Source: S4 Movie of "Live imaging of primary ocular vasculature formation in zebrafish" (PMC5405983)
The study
The authors film living, tricaine-anaesthetised zebrafish embryos by multi-photon microscopy to follow how the first blood vessels of the eye form and where each comes from. Pigment was suppressed with PTU or by using albino mutants.

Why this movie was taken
It looks at the deeper vessels of the eye, the optic artery and optic vein (the hyaloid system). The embryo is Tg(flk1:EGFP)k7, in which endothelial cells express EGFP, shown here as white on black; the marker does not separate arteries from veins. Single panel, lateral view, mainly the left eye; rostral is left and dorsal is up. Each frame is a projection of slices selected from a longer lateral recording, so vessels outside those slices are left out. Filming starts at 1 day post fertilization and lasts 18 h, one z-stack every 18 min (60 frames, played at 6 frames per second). There is no printed clock, scale bar or vessel label.

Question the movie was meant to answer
How do the vessels inside the developing eye grow and become arranged over this period?

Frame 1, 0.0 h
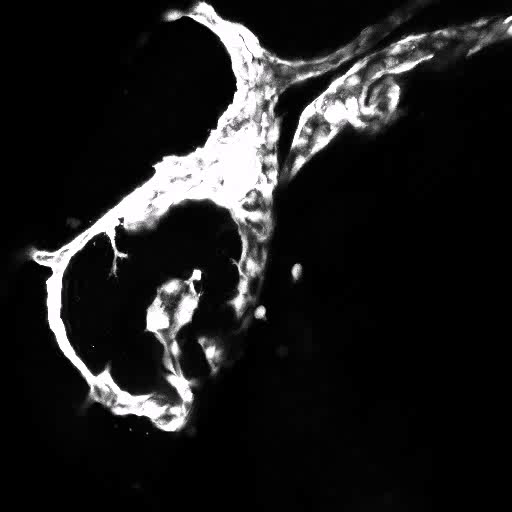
The subject is the hyaloid system, the vessels that supply the lens and the inner face of the embryonic retina. It is known from other work that endothelial cells enter the eye cup through the choroid fissure, the ventral gap in the optic cup, and collect behind the lens. An optic artery will carry blood in and an optic vein will drain it back to the head veins. Cells move in as sprouts, guided by filopodia, then join and open lumens. Because flk1:EGFP marks all endothelium, identity must be read from connections and growth, which is what this recording follows.

At 1 dpf the eye is already framed by endothelium. The thin rostral channel is probably the cranial division of the internal carotid artery, and the thick dorsal mass with its tapering caudal limb probably the primordial midbrain channel, a vein; in other embryos these meet over the eye by about 22 hpf (PMC4406013). Inside, a compact cluster of a few endothelial cells sits deep in the eye, probably behind the unlabelled lens. A narrow stalk, presumably running through the fissure, ties it to the ventral end of the rostral channel, as expected of the optic artery. Its dimmer core could be an early lumen or a loop, but nothing here shows flow. A short process points dorsally from the cluster, and a branched sprout enters from the dorsorostral margin. An endothelial group lies just caudal to the stalk. It looks isolated, but the full-depth recording of this embryo shows thin strands among it, the cluster's tip and the caudal limb, so it may be the start of a venous connection.

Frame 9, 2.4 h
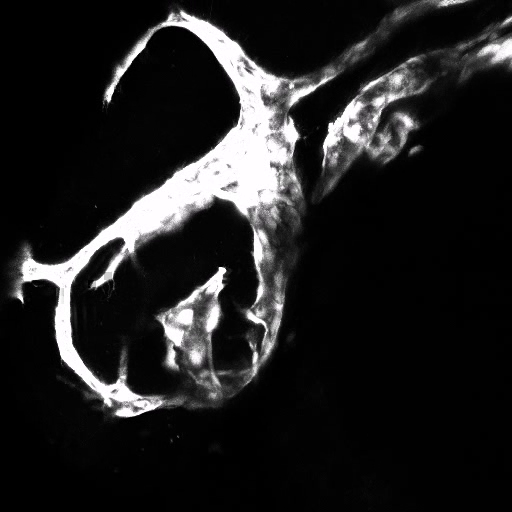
Endothelium from the caudal limb is reaching the base of the hyaloid stalk. The limb extends ventrally, and the group caudal to the stalk now looks like part of this bridge: thin strands first span the gap near the stalk base at about 0.9 h, and by 2.1 h a dim but continuous band joins the limb to the ventral channel. This is probably the optic vein taking shape, because in other embryos cells from the ventral midbrain channel migrate to the fissure and build the hyaloid vein and peripheral hyaloid vessels (PMC4406013). Flow is not visible.

Inside, the cluster's narrow stalk broadens, mostly after 1.5 h, into a wide sleeve with bright edges and a dimmer centre. Lumen opening, added cells or venous cells wrapping the arterial stalk could do this; a dorsal recording from the same study shows endothelium forming a collar around a narrower tube at the base of the hyaloid vessels. The cluster's tip reaches farther dorsocaudally.

The dorsorostral sprout seems to lengthen and then shorten, but the full-depth recording shows that it keeps growing ventrally, out of these slices. It joins a second dorsal sprout by 1.5 h and nearly meets a thin process rising from the rostroventral channel by 2.4 h, probably building the superficial radial vessels. A separate filopodia-bearing dorsorostral sprout emerges near its base from 1.8 h and runs rostroventrally. Outside the eye a dorsal sprout arcs rostroventrally.

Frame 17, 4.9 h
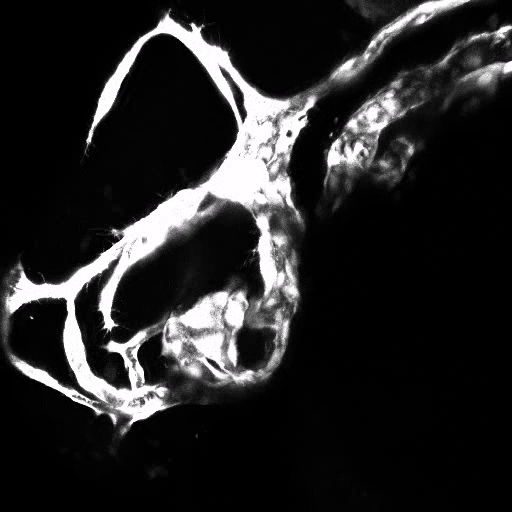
The hyaloid cluster is growing from a stalked clump into a broad basket, while superficial vessels join in front of it. The process from the rostroventral channel forks by 3.4 h, and its dim caudal arm reaches the cluster's rostral edge by about 3.7 h, then brightens. In the full-depth recording the ventrally growing dorsal sprout meets this fork at about 2.7–3.1 h and runs on from the same arm. The arm is therefore more probably the deep edge of that superficial vessel, passing close to the cluster, than a second hyaloid connection. Its stem shows paired walls around a darker core, suggesting an early lumen. This may be the nasal radial vessel joining the carotid branch, as described in other embryos (PMC4406013); flow is not visible.

The cluster widens rostrally and dark gaps appear between its cells, as expected if they spread behind the lens and form loops or lumens. Its dorsocaudal point rounds off as it nears the caudal limb; a junction there is uncertain.

The second dorsorostral sprout advances steadily ventrally, filopodia leading, until its tip nearly meets the fork's free arm, probably heading for anastomosis. Outside, a new strand links the rostral branch to the ventral channel, and the dorsal arc extends farther.

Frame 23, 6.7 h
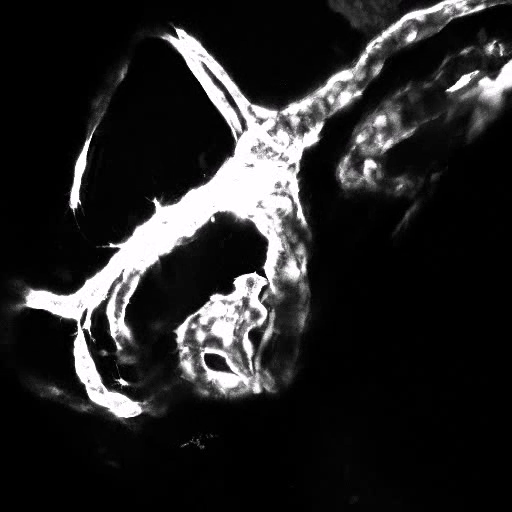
The second dorsorostral sprout completes the anastomosis it was heading for: its tip touches the fork's free arm by 5.2 h, and by 5.5 h the two are continuous. Paired walls around a dark core then show clearly along the former sprout, so a lumen is probably forming, which could open a route between the dorsal and ventral channels. A filopodium still projects from the junction.

Between 5.8 and 6.1 h the fork, ventral channel and dorsal arc's apex fade together. All of them persist in the full-depth recording of this embryo, so the selected slices changed and nothing regressed. The hyaloid cluster stays bright with a free rostral edge, as expected if the fork belongs to superficial vessels and not to the hyaloid system.

Within the cluster, a ventral slit widens into an oval space through 6.7 h, probably an enlarging loop or lumen. A dorsocaudal knob abuts the caudal limb, where drainage could form, though a junction is unproven. Outside, the dorsal arc's filopodial tip keeps growing ventrally.

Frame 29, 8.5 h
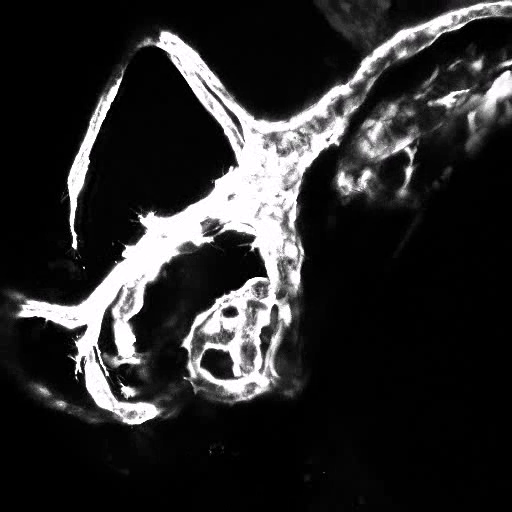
The hyaloid cluster is changing from a clump into a small vascular basket. Its ventral space enlarges steadily, and a second opening appears in the dorsal half by about 7.6 h and widens. The endothelium around them resolves into a rim and cross-bars with bright edges and dimmer cores, so I now read the ventral space as a gap between vessels rather than a lumen, with lumens probably forming in the bars. Rearranging cells could open such gaps without any cell loss.

The dorsocaudal knob flattens against the caudal limb from 7.0 h and stays there, strengthening the case for a drainage junction, though overlap in depth is still possible. A slender caudal strand brightens between the cluster's base and this contact.

The former dorsorostral sprout thickens, its dark core becomes less distinct, and its ventral end spreads sideways by 8.2 h, perhaps through cell rearrangement at the junction. Outside, the dorsal arc brightens and extends ventrally behind its filopodial tip.

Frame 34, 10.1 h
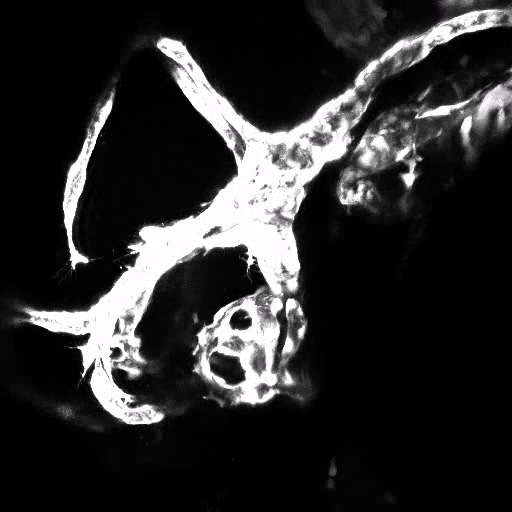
The hyaloid basket is settling into a small set of loops whose openings are still being resized, and its drainage side is maturing. Its dorsal gap widens until about 9.5–9.8 h, then is roughly a quarter smaller by 10.1 h; the ventral gap peaks at 9.5 h and returns to about its earlier size. The dim-cored bar between them persists, so the cells are reshaping the loops without further splitting. The slender caudal strand thickens into a bright-edged, dimmer-cored vessel beside a dark slit. By 10.1 h it and the basket's dorsocaudal corner both meet the end of the caudal limb, supporting a drainage route there, though no flow is seen.

Where the caudal limb leaves the dorsal mass, processes extend at 9.2 h, enclose small gaps by 9.5 h, and merge as the limb broadens, probably by fusion or cell spreading; filopodia still probe ventrally.

The former dorsorostral sprout's ventral end becomes perforated and draws closer to the rostral channel, consistent with remodelling into a plexus. Outside, the dorsal arc's tip turns caudally, its filopodia nearing those of the dorsal mass, perhaps heading for anastomosis.

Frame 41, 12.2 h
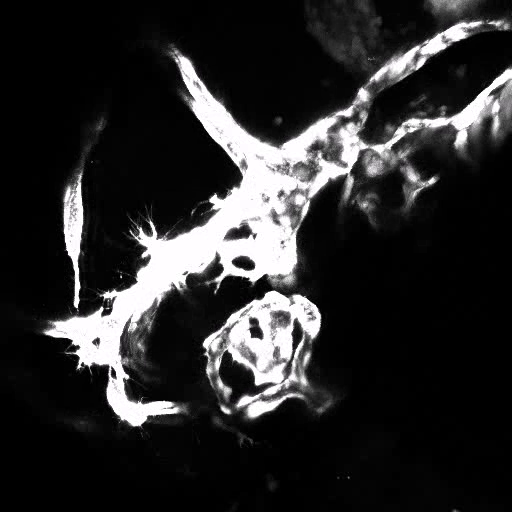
The hyaloid basket is refining into tubes. Its rim resolves into bright walls around a dimmer core, along the rostral side by 11.0 h and the ventral side later, as expected if cells align around opening lumens. The ventral gap widens by about 40% by 11.9 h. The dorsal gap shrinks to a slit by 10.7 h, then reopens to nearly half its former size by 11.9 h, so the loops are still being reshaped.

From 11.0 h, processes from the dorsal endothelium and caudal limb bridge the space between them; the strands thicken and enclose two gaps by 12.2 h, consistent with sprouting and anastomosis into a plexus.

Outside, the dorsal arc bypasses the dorsal mass, correcting my predicted target. Its tip grows ventrally almost to the rostral branch, where filopodia multiply, while the dorsal mass extends its own tuft.

At 12.2 h the basket's dorsal rim curves smoothly into the caudal vessel and the caudal limb seems detached. Several vessels dim at the same moment, and the full-depth recording shows endothelium still spanning the space, so the slices changed and the limb did not withdraw. Vessels overlapping in depth could fill that space too, so the drainage junction remains unproven.

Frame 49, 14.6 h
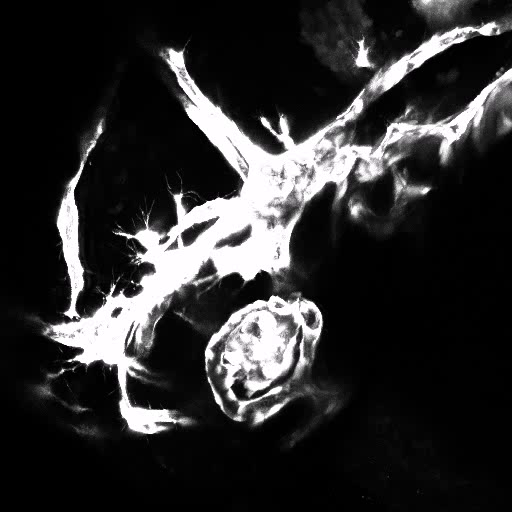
The hyaloid vessels are maturing from an open basket into a ring-shaped tube enclosing a denser inner network. The rim now shows two bright walls around a dimmer core along most of its circumference, and its dorsocaudal corner appears as a small circle with a dark centre, as expected of a lumen. In other embryos peripheral hyaloid vessels are venous and central ones arterial (PMC4406013), so ring and inner network may differ in the same way. A strand divides the ventral gap at 12.5 h; cell processes then fill most of it by 14.6 h, probably through sprouting and spreading behind the lens, though added slices could contribute.

The caudal limb looks separated from the ring by a dark gap, but endothelium spans that gap in the full-depth recording, so these slices cannot test the drainage junction. Fainter ventrocaudal strands at the base are another possible route, where a hyaloid vein would leave through the fissure.

The rostral channel narrows ventral to the plexus, to between a third and a half of its 12.2–12.5 h width by 14.6 h, and may be starting to be pruned.

In the dorsal plexus, one gap closes by about 13.7 h, while processes along the rostral margin enclose new ones, consistent with continued remodelling. The dorsal arc's widening tip reaches the rostral plexus, probably beginning anastomosis. A new forked sprout rises dorsally from 13.1 h.

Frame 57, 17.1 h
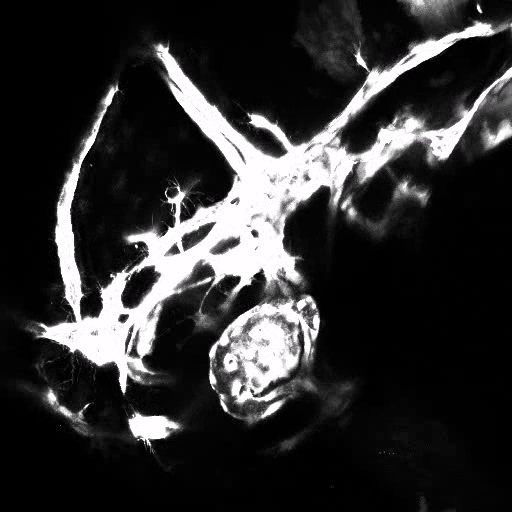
The plexus next to the eye is adding loops while the hyaloid ring keeps filling and the rostral channel is cut through. From 15.6 h, processes extend ventrally from the plexus into the dark space beside the ring; by 16.2 h one pair encloses a small gap, and a longer, thinner strand appears to meet a faint patch of endothelium by 16.8 h. That fits filopodia-led anastomosis, but superficial vessels overlie the patch, so contact is uncertain. The caudal limb's tip also sends processes toward the ring, and dim signal bridges much of the gap; a drainage junction stays possible but unproven.

Within the hyaloid network, the ventral gap shrinks to slits and a small bright-walled circle with a dark core sharpens from 16.2 h, probably a vessel lumen seen end-on.

Rostrally, filopodia meet and thicken to enclose a larger mesh by 16.8 h. The dorsal arc's base broadens onto the plexus, supporting anastomosis. The rostral channel's remaining strand to the ventral endothelium thins to a thread by 15.6–15.9 h and is broken by about 16.5–16.8 h, with only filopodia crossing. The full-depth recording shows the same break, so this is probably pruning of a once broad vessel, perhaps because blood now takes other routes. The forked dorsal sprout becomes a single branch bending rostrally.

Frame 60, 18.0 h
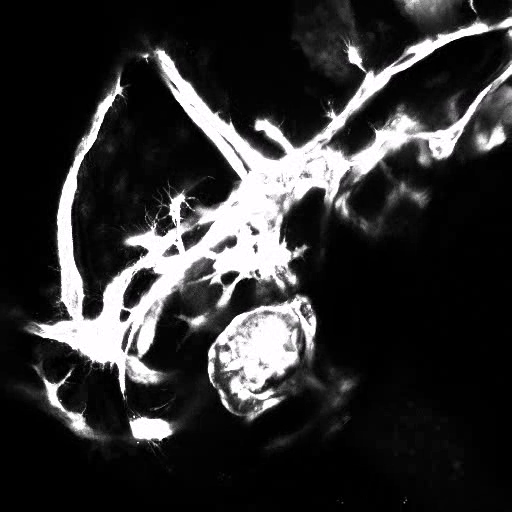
The eye's vessels end the recording still remodelling, with the hyaloid network more compact and the neighbouring plexus still sprouting. The ring keeps its bright rim while endothelium fills more of its interior, and the small dark-cored circle is no longer distinct by 18.0 h. Cell packing or a change in depth could each hide that lumen.

The caudal limb puts out a new caudal process from 17.4 h, which branches. A dark gap remains before the ring in these slices, though the full-depth recording shows endothelium there, so the drainage junction is still unproven. The long strand from the plexus to the faint patch has faded by 17.4 h, so that contact was transient or has moved out of the slices; the patch then brightens and extends processes of its own, while nearby processes enclose a small gap.

Rostrally, the larger mesh narrows to a slit as its bordering vessels thicken. The severed rostral channel does not rejoin: its tapered tip and the ventral endothelium stay apart through 18.0 h with only fine filopodia between them, supporting lasting pruning. Beside it, a ventral sprout forks toward the plexus, whereas the rostrally bent dorsal sprout shortens and blunts, probably retracting.

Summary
Endothelial cells build the hyaloid system by gathering deep in the eye, probably behind the lens, then opening spaces, forming tubes and filling in a network. At 0.0 h a few cells sit on a narrow stalk, presumably in the choroid fissure. By 2.1 h endothelium from the caudal limb reaches the stalk's base; the stalk broadens by 2.4 h, and the cells form a broad basket by 4.9 h. Gaps open between endothelial bars from 5.8 to about 9.8 h, giving a few loops that are then resized. From 11.0 h the rim resolves into paired walls around a dimmer core, probably a lumen, and by 14.6 h it forms a nearly complete ring. Endothelium then fills the interior through 18.0 h.

Around this network, filopodia-led sprouts join into channels. A dorsorostral sprout meets a ventral fork by 5.5 h, and a dorsal arc grows ventrally, reaching the rostral plexus by about 14.6 h. The dorsal plexus repeatedly gains and closes gaps from 11.0 h. The rostral channel that framed the eye at the start narrows from about 12 h, breaks by about 16.5–16.8 h and does not rejoin.

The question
The movie answers this partly. It shows clearly how the hyaloid vessels change from a stalked cluster (0.0 h) to a basket (4.9 h), loops (10.1 h), a tubular ring (14.6 h) and a denser network (18.0 h). It also shows surrounding vessels extending through sprouting and apparent anastomosis (5.2–5.5 h, 14.6–18.0 h) and one probably being pruned (12–18 h).

It does not prove which vessel is the optic artery or the optic vein. The stalk, arising from the rostral channel, is the likely artery, and the caudal band at its base the likely vein, because in other embryos central hyaloid vessels come from the optic artery and peripheral ones from the venous midbrain channel (PMC4406013). The rostral link at 3.7–5.8 h is more probably a superficial vessel. The caudal limb's dark gap after 12.2 h reflects slice choice, since endothelium spans it at full depth. The selected slices, an endothelial marker common to both vessel types and the absence of visible flow limit the answer.

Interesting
The caudal limb reaches the stalk base by 2.1 h, and by 10.1 h its end meets the basket beside a new caudal vessel. Limb cells may build the ring, which would make it venous around an arterial centre. Confidence is low to moderate because changing slices hide the joins; photoconverting limb cells and imaging complete stacks would test it.

At 14.6 and 18.0 h the ring has a smooth outer edge with few visible filopodia, while the dorsal plexus bristles with them. The ring may have left the sprouting state, perhaps through local differences in VEGF or Notch signalling. Confidence in the contrast is moderate, but low in its cause; signalling reporters and timed inhibition would test it.

The rostral channel thins over about four hours and then parts, while new vessels nearby join. Flow may be diverted into them, leaving the old segment to be pruned. Confidence in the break is high because it also appears at full depth, but low in its cause; microangiography before and during thinning, and stopping the heartbeat, would test it.

